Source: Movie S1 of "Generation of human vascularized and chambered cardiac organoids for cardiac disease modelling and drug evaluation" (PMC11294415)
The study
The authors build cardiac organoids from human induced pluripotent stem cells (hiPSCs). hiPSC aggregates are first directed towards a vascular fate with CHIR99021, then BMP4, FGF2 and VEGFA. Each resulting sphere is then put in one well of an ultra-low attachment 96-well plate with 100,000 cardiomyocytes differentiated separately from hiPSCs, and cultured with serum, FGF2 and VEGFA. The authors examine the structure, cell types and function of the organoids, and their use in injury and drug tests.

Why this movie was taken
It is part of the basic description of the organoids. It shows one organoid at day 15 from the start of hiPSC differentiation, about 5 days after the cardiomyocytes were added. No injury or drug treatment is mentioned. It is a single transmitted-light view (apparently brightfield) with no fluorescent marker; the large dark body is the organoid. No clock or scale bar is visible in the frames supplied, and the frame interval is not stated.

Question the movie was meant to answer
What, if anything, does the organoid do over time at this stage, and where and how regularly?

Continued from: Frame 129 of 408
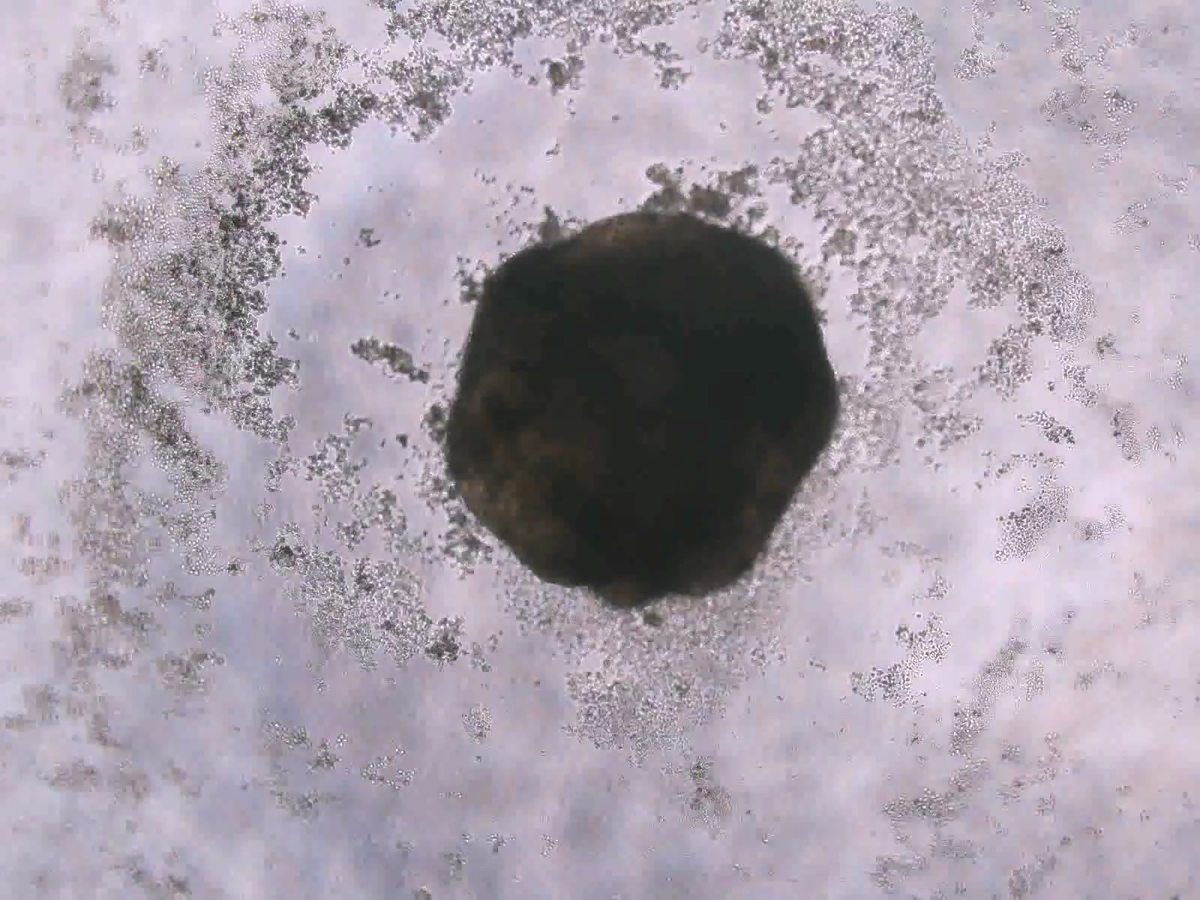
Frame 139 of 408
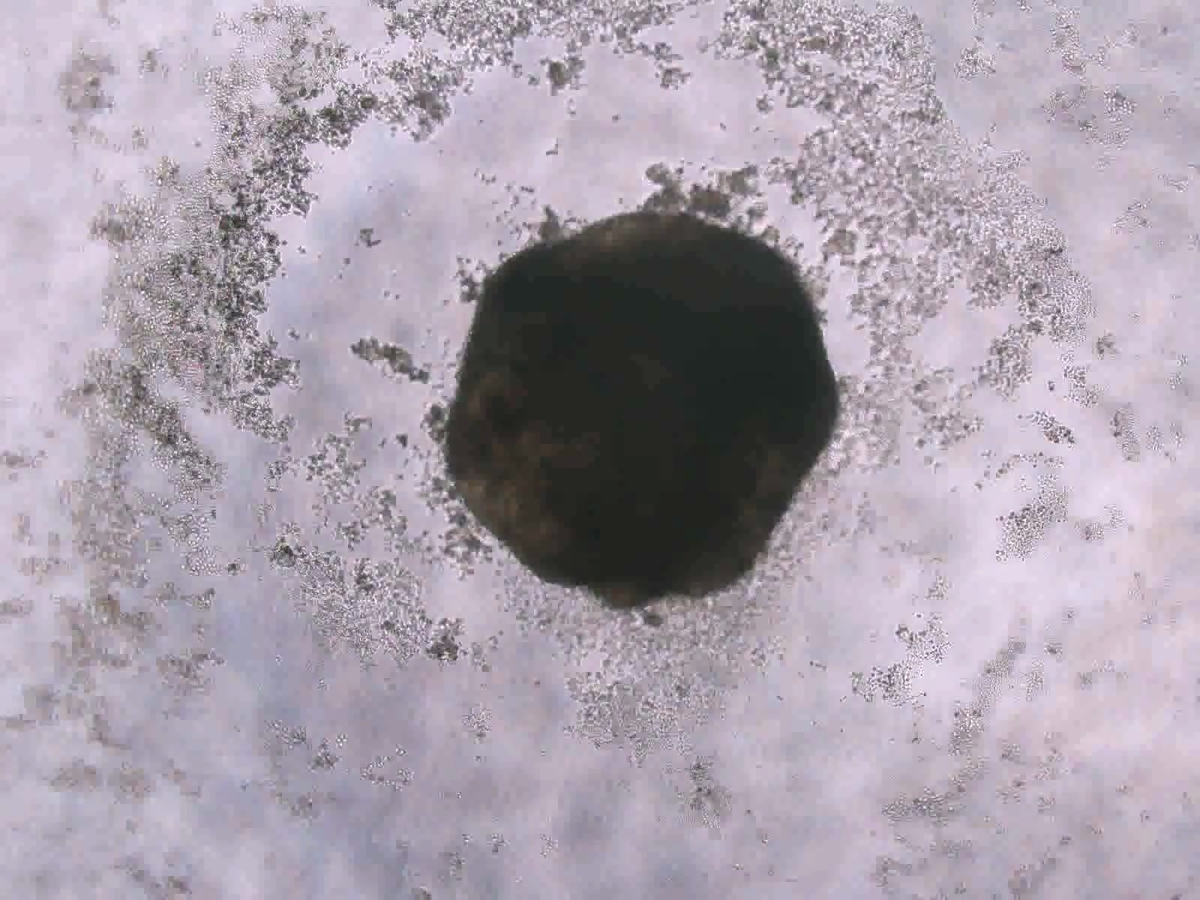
The organoid relaxes from its third beat. The bulged edge moves most of its remaining way outward over this interval and lies close to its resting line at frame 139. The flank beside the angular corner is already back, even fractionally beyond its resting position, as if it were slightly displaced while the bulged side is still shortened.

The two regions therefore relax at different speeds after contracting together. The bulged side may contain cardiomyocytes that clear calcium more slowly, or it may be softer, less muscular tissue that is pulled by its neighbours and recoils passively; the movie does not identify cell types. The unattached cells nearby stay put, so the movement is confined to the tissue and what clings to it.

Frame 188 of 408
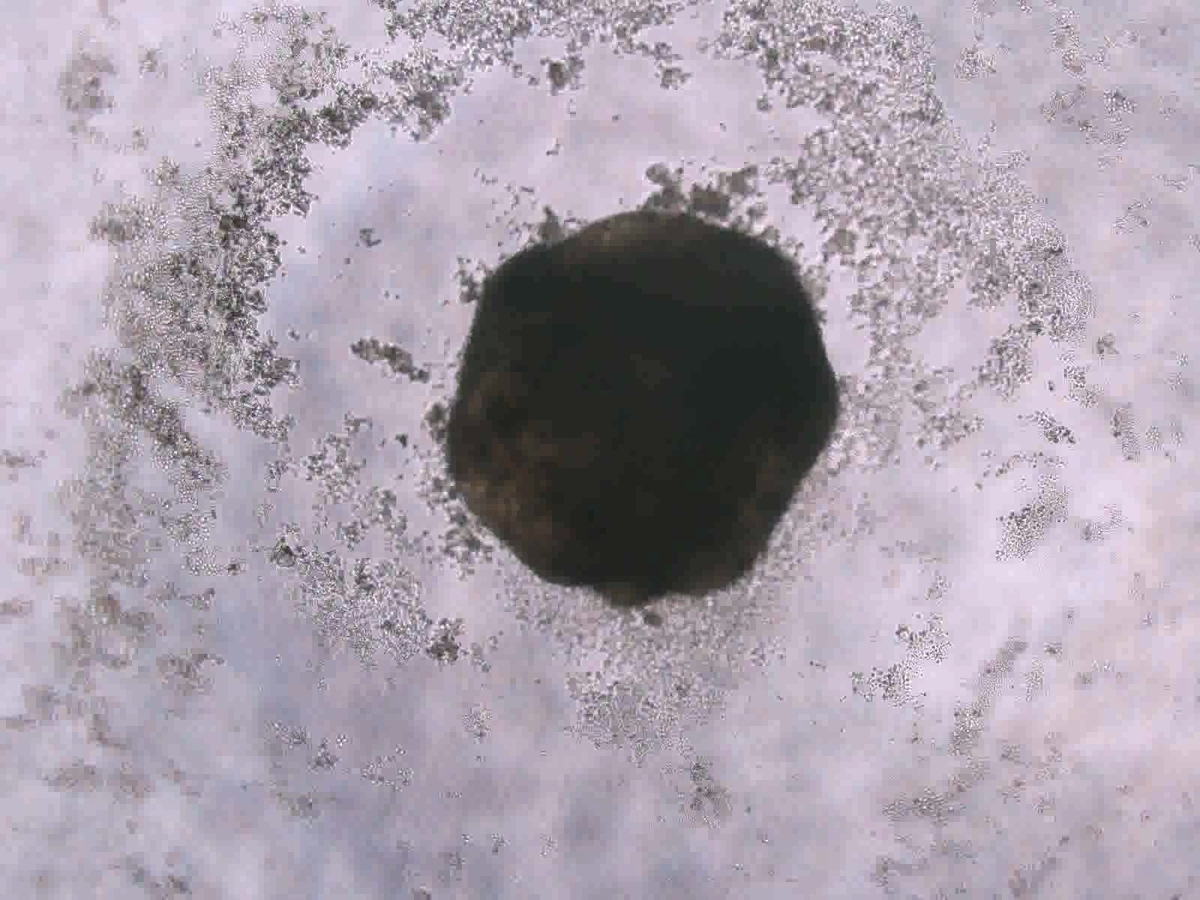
The organoid rests for most of this interval and then beats a fourth time just before it ends. Its outline holds still to about frame 181; then the bulged edge and the flank beside the angular corner are pulled in, the bulged edge most strongly at about frame 185. At frame 188 the organoid is in mid-relaxation, which is why the flank facing the elongated loose clump still lies slightly inward.

The peak comes about 62 frames after the third, against 49 to 50 for the two earlier intervals, so the rhythm is regular but not fixed. The size and pattern of movement are unchanged, so the delay reflects when the tissue fires, not how strongly it contracts. A slower diastolic drift in the pacemaking cells would do this; cooling on the microscope stage is one possible cause, and ordinary beat-to-beat variability in hiPSC-cardiomyocytes another. Nothing here separates them.

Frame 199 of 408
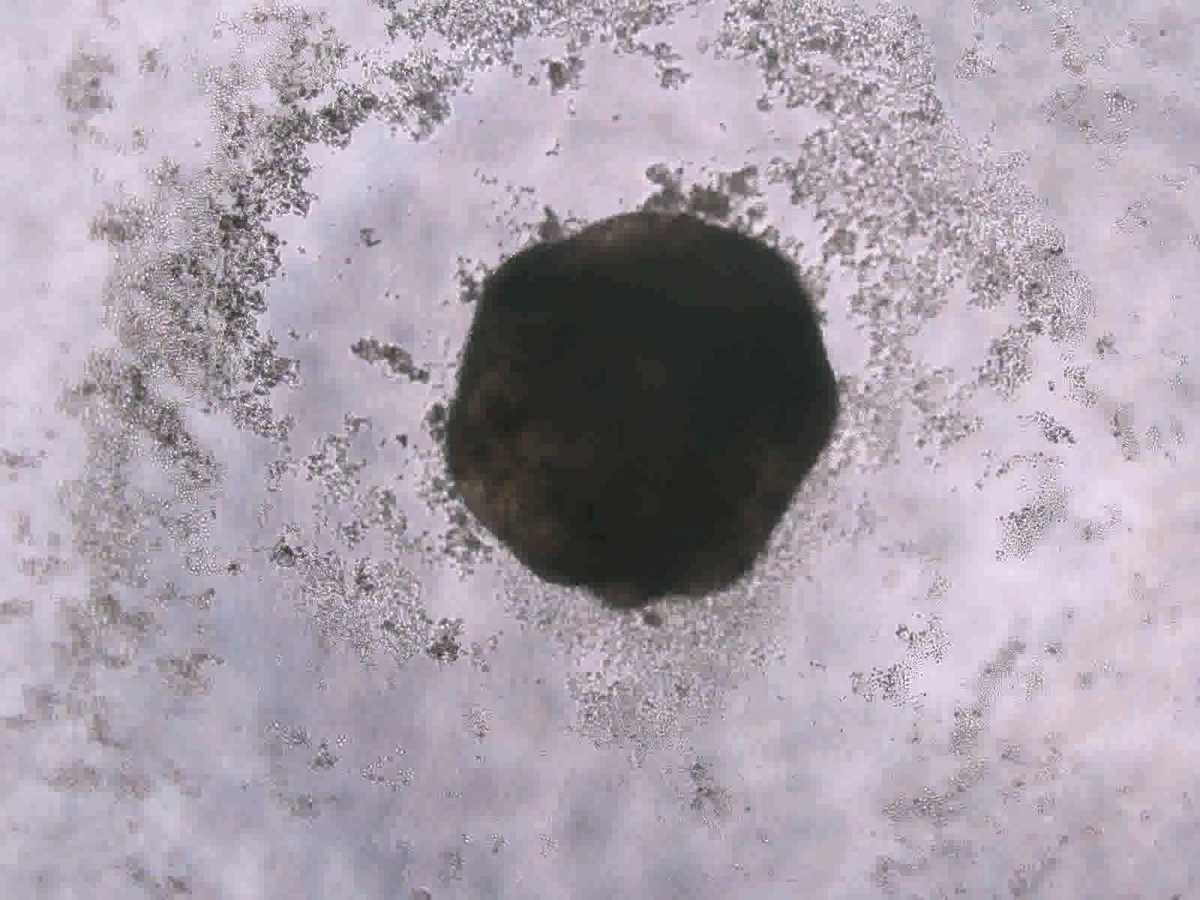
The organoid completes relaxation from its fourth beat. The bulged edge, still well inside its resting line at frame 188, returns quickly over the next frame or so and then creeps outward until it is almost at rest by frame 199. The flank facing the elongated loose clump also moves back outward, while the flank beside the angular corner is already at rest.

The return restores the same outline as after the earlier beats, so four contractions have left no lasting change of shape. Calcium must be removed between beats for this, by sarcoplasmic reticulum uptake and export across the membrane, but the movie reports only the mechanical result. No second contraction follows within the relaxation, so there is no sign of a paired or premature beat here.

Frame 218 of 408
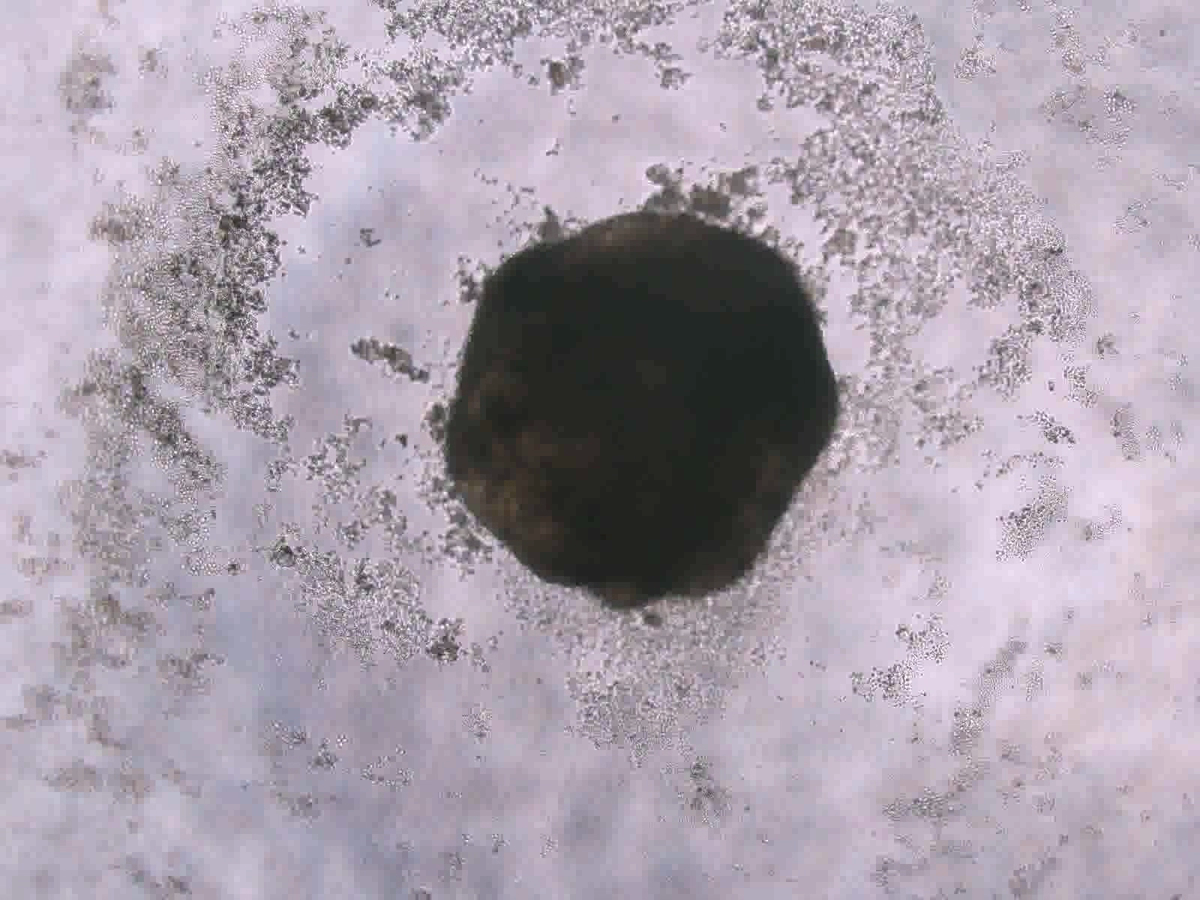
The organoid is in diastole. Its facets, the bulge and the attached clumps keep their resting positions over this interval, apart from the last slight settling of the bulged edge, and no part of the margin twitches on its own.

The movie is now past halfway with four contractions behind it. By frame 218 only about 33 frames have passed since the last peak, less than the shortest interval seen so far, so no beat is yet due. The absence of small out-of-step movements between beats supports a common trigger for the visible margin, though cells too weak to move the edge, or buried in the opaque core, could still fire separately.

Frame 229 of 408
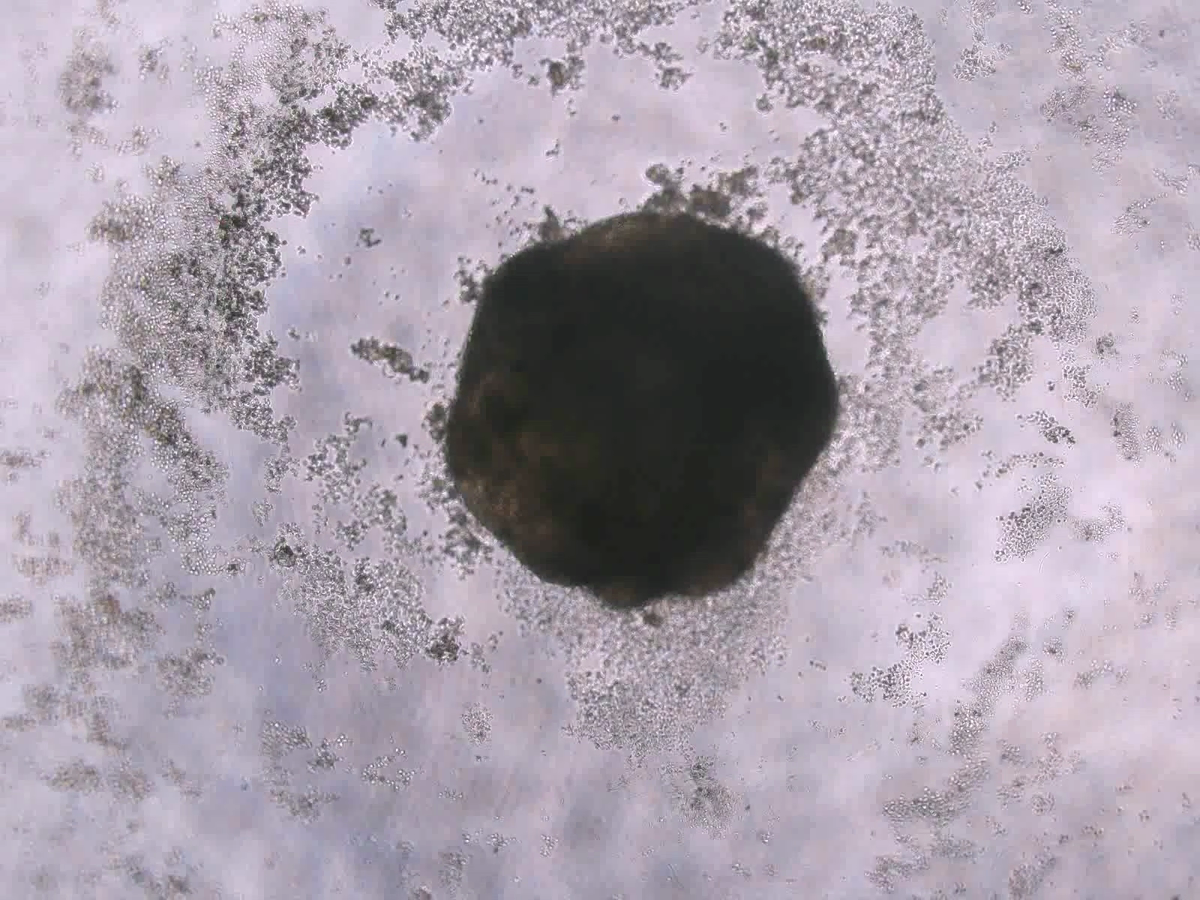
The organoid stays in diastole. Its angular corner, the flank below it and the bulge keep their resting positions, and the loose cells packed against the corner are neither pulled nor pushed. The change of texture at the last moment also affects the loose cells and empty background, so it is compression.

At frame 229 about 44 frames have passed since the last peak, close to but still below the shortest interval between beats, so the tissue is behaving as its own rhythm predicts. The pacemaking cells are presumably in the later part of their drift towards threshold, with the rest of the coupled tissue held near its resting potential until they fire.

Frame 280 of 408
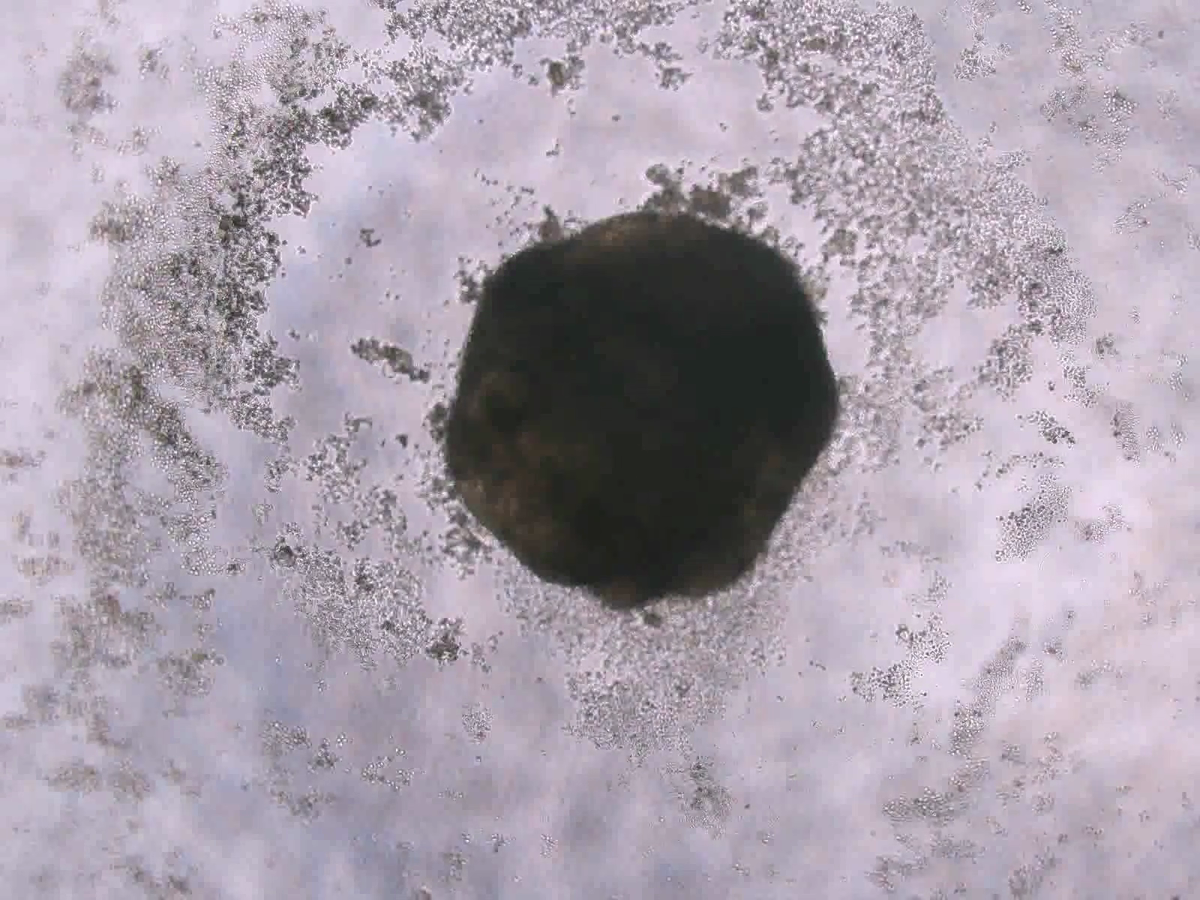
The organoid contracts for a fifth time early in this interval. The bulged edge and the flank beside the angular corner begin to move in at about frame 235, the bulged edge peaks near frame 238 and is half relaxed by about frame 243; it then creeps back to its resting line by about frame 260 and stays there. The edge opposite the bulge again moves outward during the pull, so the silhouette shrinks by only about half a percent.

The peak comes about 53 frames after the fourth, between the earlier short intervals and the long one. The movement is as large as in the earlier beats, so contraction strength is steady over five cycles. Inward movement on one side with outward movement on the other suggests that the tissue changes shape or shifts slightly as a body. Either would follow if contractile cells are unevenly placed, or if the tissue is free to move on a non-adhesive surface; the opaque core hides which.

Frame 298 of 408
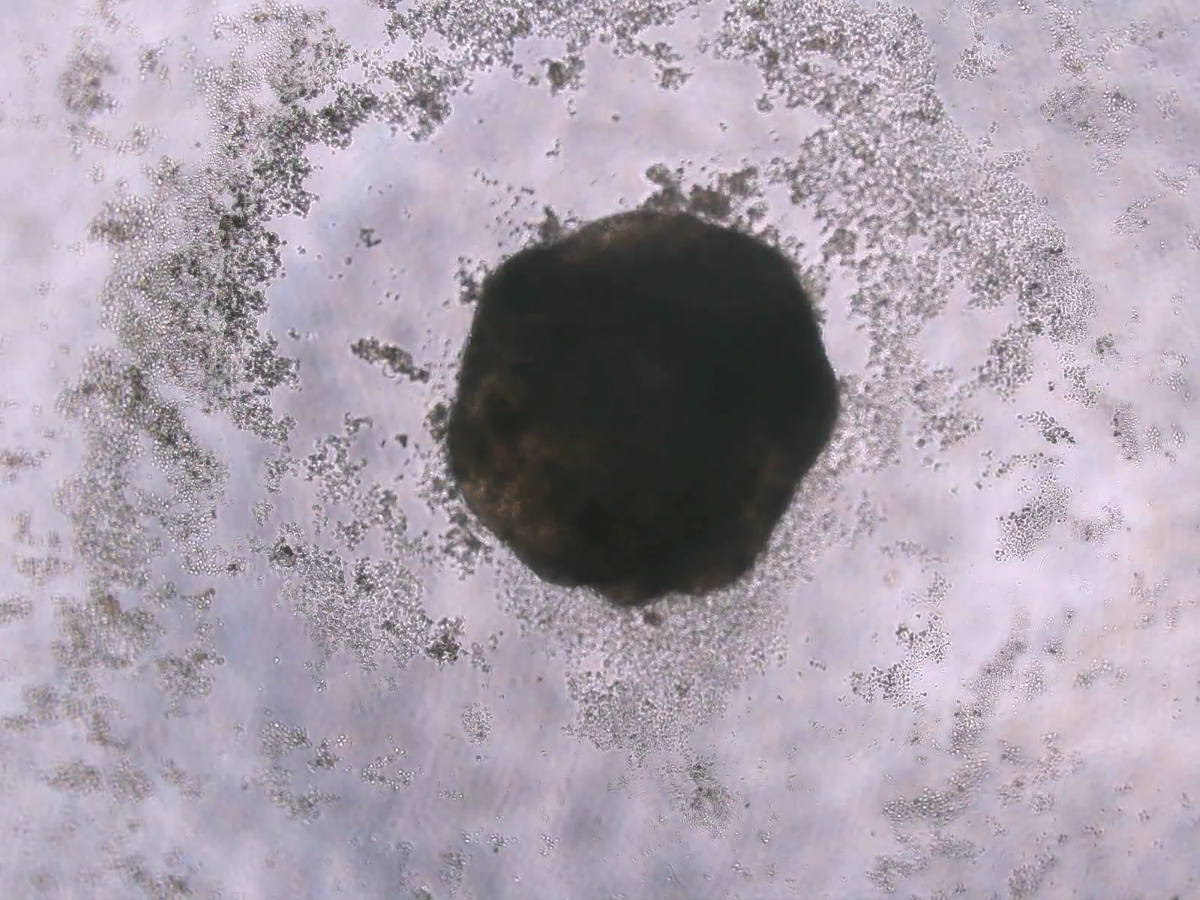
The organoid begins its sixth beat near the end of this interval. It rests until about frame 292; then the bulged edge, the flank beside the angular corner and the flank facing the elongated loose clump all draw inward, with the bulged edge furthest in at about frames 296 to 297. At frame 298 the tissue is still visibly contracted, although the flank beside the corner has already started to return.

The peak comes about 59 frames after the fifth, so intervals now range from about 49 to 62 frames. The bulged edge again moves about three-quarters of a percent of the tissue diameter on average, and about one percent at its most mobile point. The detached cells stay put. Translucent tissue inside the margin near the elongated clump shifts inward with the edge, which shows that real tissue is displaced and not just the outline.

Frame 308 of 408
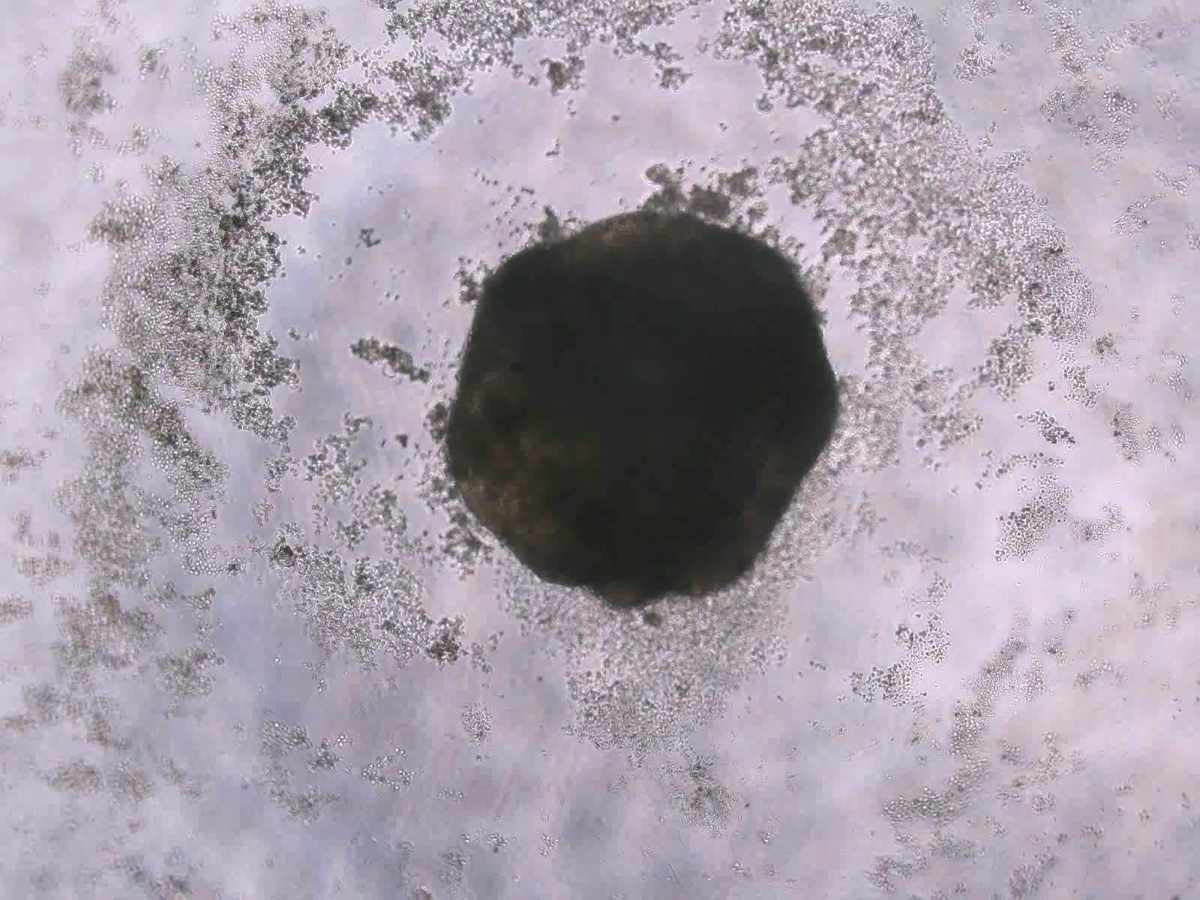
The organoid relaxes from its sixth beat. The bulged edge, still strongly drawn in at frame 298, springs most of the way back by the next frame or two and then creeps outward; it remains just inside its resting line at frame 308. The flank beside the angular corner has returned completely, and the edge opposite the bulge falls back from its slight outward position.

A contraction that rises over a few frames and reverses at once, with a slower tail, fits a single twitch triggered by one action potential and not a sustained contracture. The step-like return is sharpened by video compression, which refreshes the edge at intervals, so relaxation speed cannot be read off exactly.

